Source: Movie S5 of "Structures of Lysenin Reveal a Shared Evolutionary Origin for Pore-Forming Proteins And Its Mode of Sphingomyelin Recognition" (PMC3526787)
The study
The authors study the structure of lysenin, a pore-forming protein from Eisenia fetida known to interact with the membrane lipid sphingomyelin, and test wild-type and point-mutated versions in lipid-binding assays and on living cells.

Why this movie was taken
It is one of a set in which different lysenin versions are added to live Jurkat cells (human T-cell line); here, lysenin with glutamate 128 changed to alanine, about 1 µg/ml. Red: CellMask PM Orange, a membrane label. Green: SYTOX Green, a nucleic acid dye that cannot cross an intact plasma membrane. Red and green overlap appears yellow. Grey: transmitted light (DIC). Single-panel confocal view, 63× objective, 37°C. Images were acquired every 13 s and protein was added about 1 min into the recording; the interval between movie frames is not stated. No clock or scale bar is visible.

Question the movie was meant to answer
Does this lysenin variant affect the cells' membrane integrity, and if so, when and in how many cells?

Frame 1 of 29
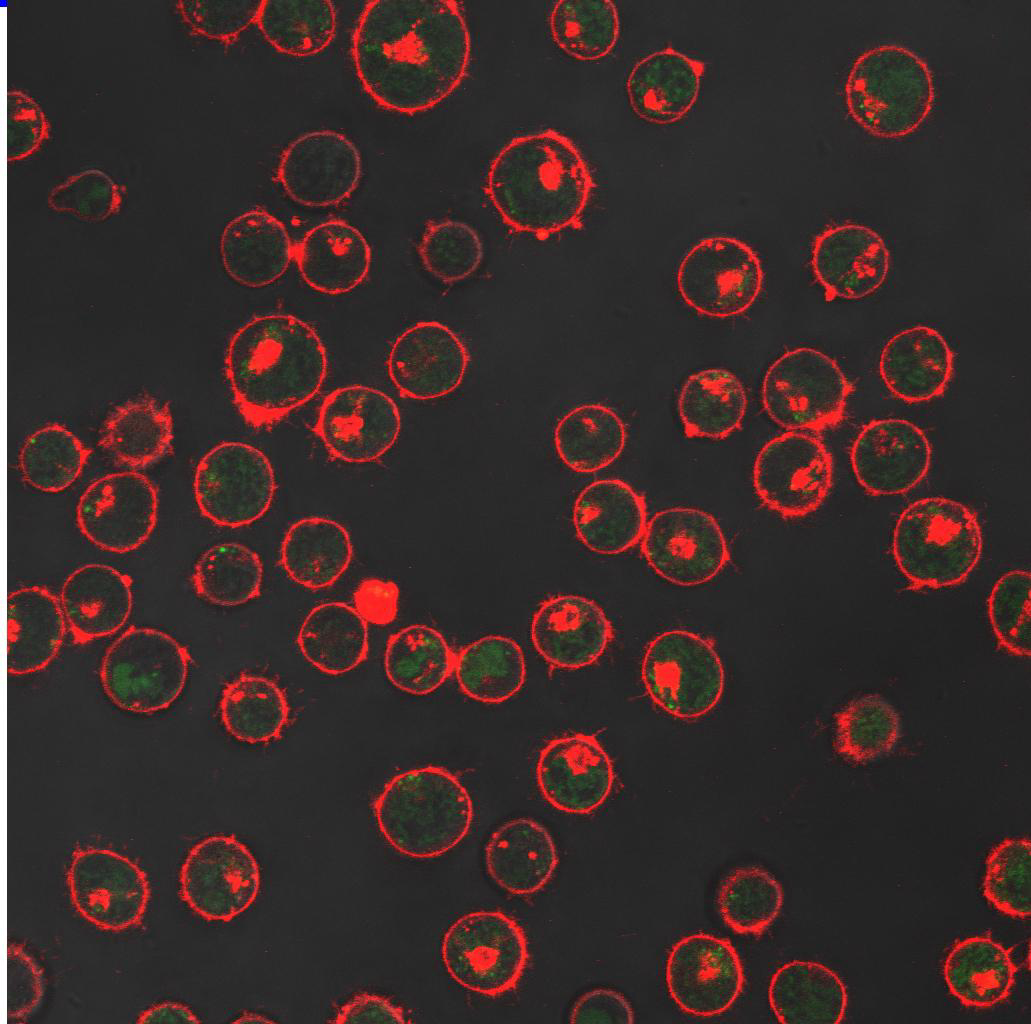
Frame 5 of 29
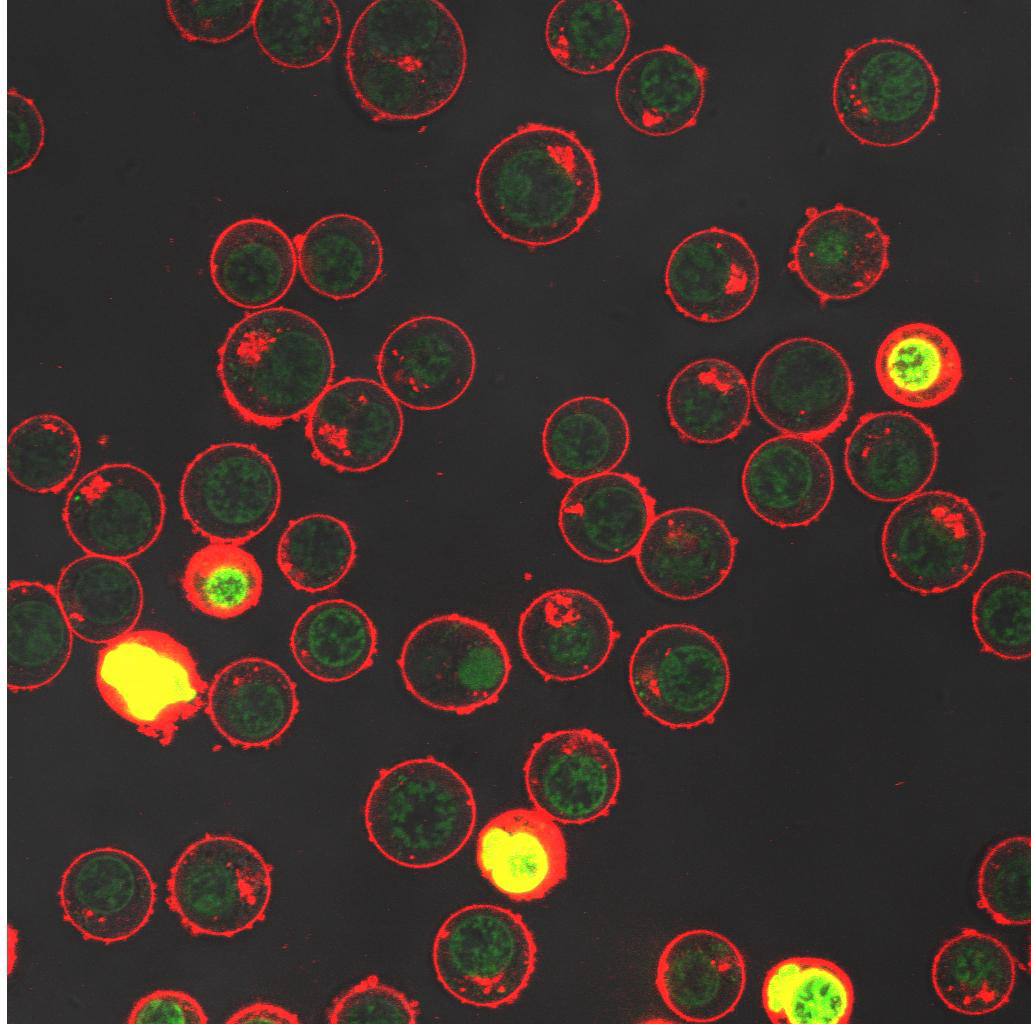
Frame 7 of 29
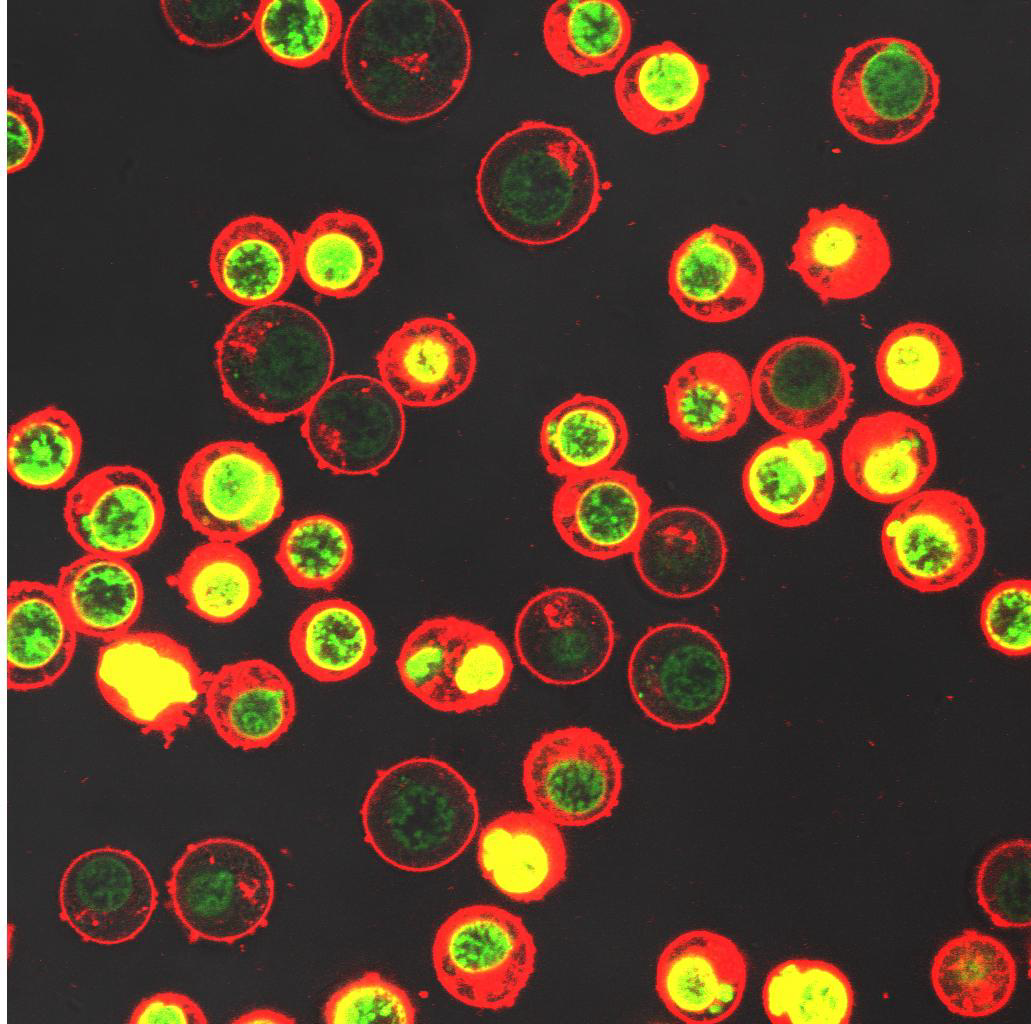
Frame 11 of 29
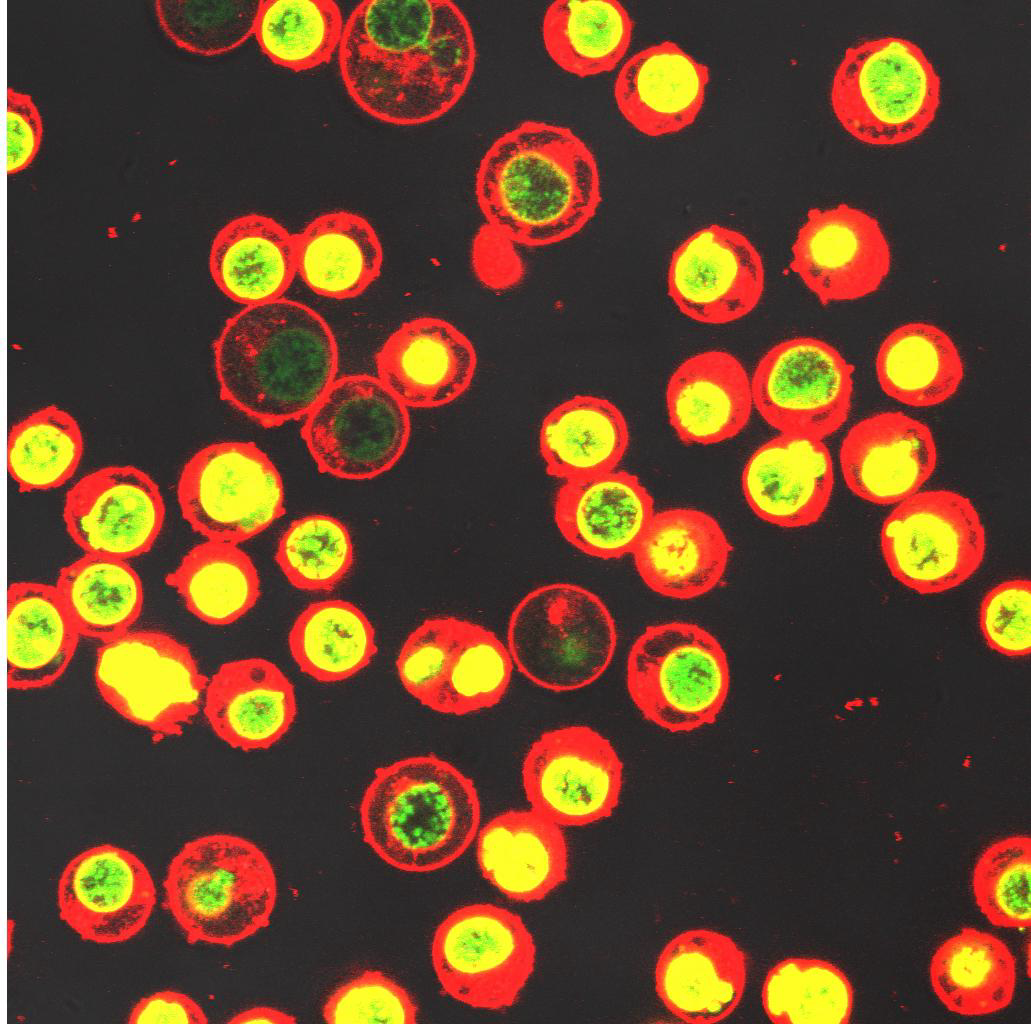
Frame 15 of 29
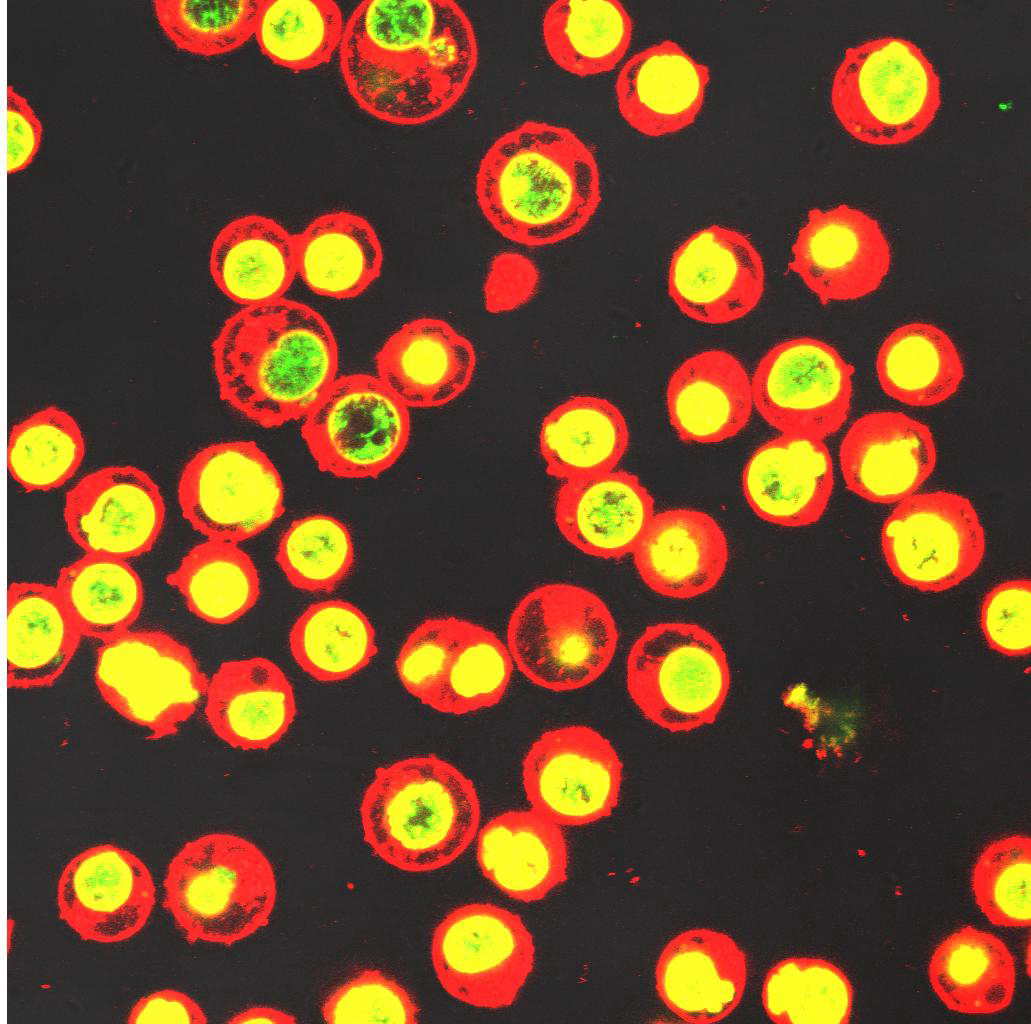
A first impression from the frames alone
Two joined cells become one rounded body with two nuclei during swelling, before SYTOX entry. Seen: two rims meet at a CellMask-rich contact in frames 1-3; in frame 4 one oval outline has replaced them with no visible partition, it rounds by frame 5, and two SYTOX-bright nuclei share it in frame 6. The merger precedes overt dye entry. Inference: swelling tension may reopen an unfinished cytokinetic bridge; fusion of separate cells is the alternative. Binucleation by a pore-forming toxin would be an unexpected effect beyond lysis.

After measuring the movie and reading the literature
Four joined cell pairs open during toxin swelling
In three of five movies of human T cells exposed to a pore-forming worm toxin, four touching cell pairs became one body as cells swelled, one to three frames before the dye that marks membrane rupture rushed in.

First, what is missing. No midbody marker, mixed cytoplasmic labels, z-stack or toxin-free swelling exists, so neither sister identity nor cause is tested. The one available control, the little-swelling double mutant, had no openings among 6 touching pairs; at the rate elsewhere (4 of about 34) that is expected by chance about half the time. 

What is seen is solid. In the E128A movie two closed rims touching at a bright contact (frames 1-3) become one oval outline in frame 4 and a body with two bright nuclei by frame 6. The contact wall falls from 122 to near background. An automatic test for two lumens becoming one, run on five movies, found this pair and three more: two with K21A and one with Q117A. Two other hits were single cells with a Golgi-like mass. In one K21A pair and the Q117A pair the waist opens over several frames with both nuclei in view, which argues against one cell sliding over another.

All four openings occurred when the field's median cell cross-section had reached about 1.35-1.6 times its start. Overt SYTOX entry came one to three frames later, although faint rises had begun in two pairs a frame or more earlier, so the membrane need not have been intact to ions. Wild type lysed too quickly to be informative.

About 30 of 34 touching pairs in the three movies stayed apart. I therefore favour, at about 50%, unfinished cytokinetic bridges between sisters being pushed open by swelling. The partners are similar in size, and the E128A pair has the compact chromatin of recently divided cells. Several results speak against it: equally matched pairs often do not merge; three of four pairs have interphase-looking nuclei, leaving fusion of separate cells at about 25%; a telophase cell under the double mutant lost its shallow waist with hardly any swelling, so saline or light may weaken cytokinesis; and after lysis waists partly return and halves fill unequally, so full mixing is not shown.

The source paper prints before and after images (Figure 4B,C) but the passages read, the legend and the supplement text do not mention merging. No other paper was opened; search listings gave related work on bridge tension, electrofusion and swelling before lysis, none describing this. Absence in print is provisional. The claim covers four pairs under three lysenin mutants, no more.

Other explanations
1) Fusion of two separate cells, promoted by toxin or tension (about 25%). For: tight contact beforehand; interphase nuclei in 3 of 4 pairs; swelling widens fusion pores (established knowledge, not opened). Against: only 4 of about 34 touching pairs, and these are size-matched, though so are some that do not merge. 2) Cytokinesis weakened by saline, dye or illumination rather than toxin (about 15% as main cause). For: in the double-mutant movie 1 telophase cell with a shallow waist rounds up between frames 1 and 9 with almost no field swelling. Against: no closed pair opened there, but only 6 touching pairs were listed. 3) Overlap or focus shift hiding a partition (about 5%). Against: one continuous outline, waist opening over several frames, both nuclei in plane. For: single plane only; the E128A pair shows one nucleus in frames 4-5, and waists partly return after lysis. 4) Direct action on sphingomyelin at the bridge, independent of swelling (about 5%): not separable here. 5) Segmentation artefact: explains 2 of 6 automatic hits, excluded by eye for the other 4.

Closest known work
Only paper opened: PMC3526787 (source, in passages). Same movies; it reports permeabilisation and dye timing only. What is left as new is the opening of 4 touching pairs before overt dye entry. Not opened, seen as search listings only: PMC5823655 (tension-driven abscission in fibroblasts; same bridge, opposite outcome), PMC9730121 (review of abscission mechanics), PMC11026109 (buffer osmotic pressure and electrofusion; fusion by electric pulses), PMC9550178 (sphingomyelin analogue at fly cleavage furrow; no toxin), PMC8778525 (alpha-hemolysin swells red cells before lysis; no merging). From memory, untested: lysenin as a label for sphingomyelin at cleavage furrows. No close independent paper was read, so novelty is provisional.

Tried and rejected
Overlap illusion: judged unlikely. General fusion of touching cells: rejected, about 30 of 34 listed pairs stay apart. Mixing alone: not excluded, because the double-mutant control has only 6 touching pairs. Automatic hits at main (480,948) and mmc8 (564,61): single cells with a Golgi-like mass. Q117A two-nucleus cell near (142,635): already one outline at frame 1. Large wild-type two-nucleus cell: one outline at frame 1. Not run: wall profiles for all pairs and unmerged controls (calls exhausted); one further literature search refused.

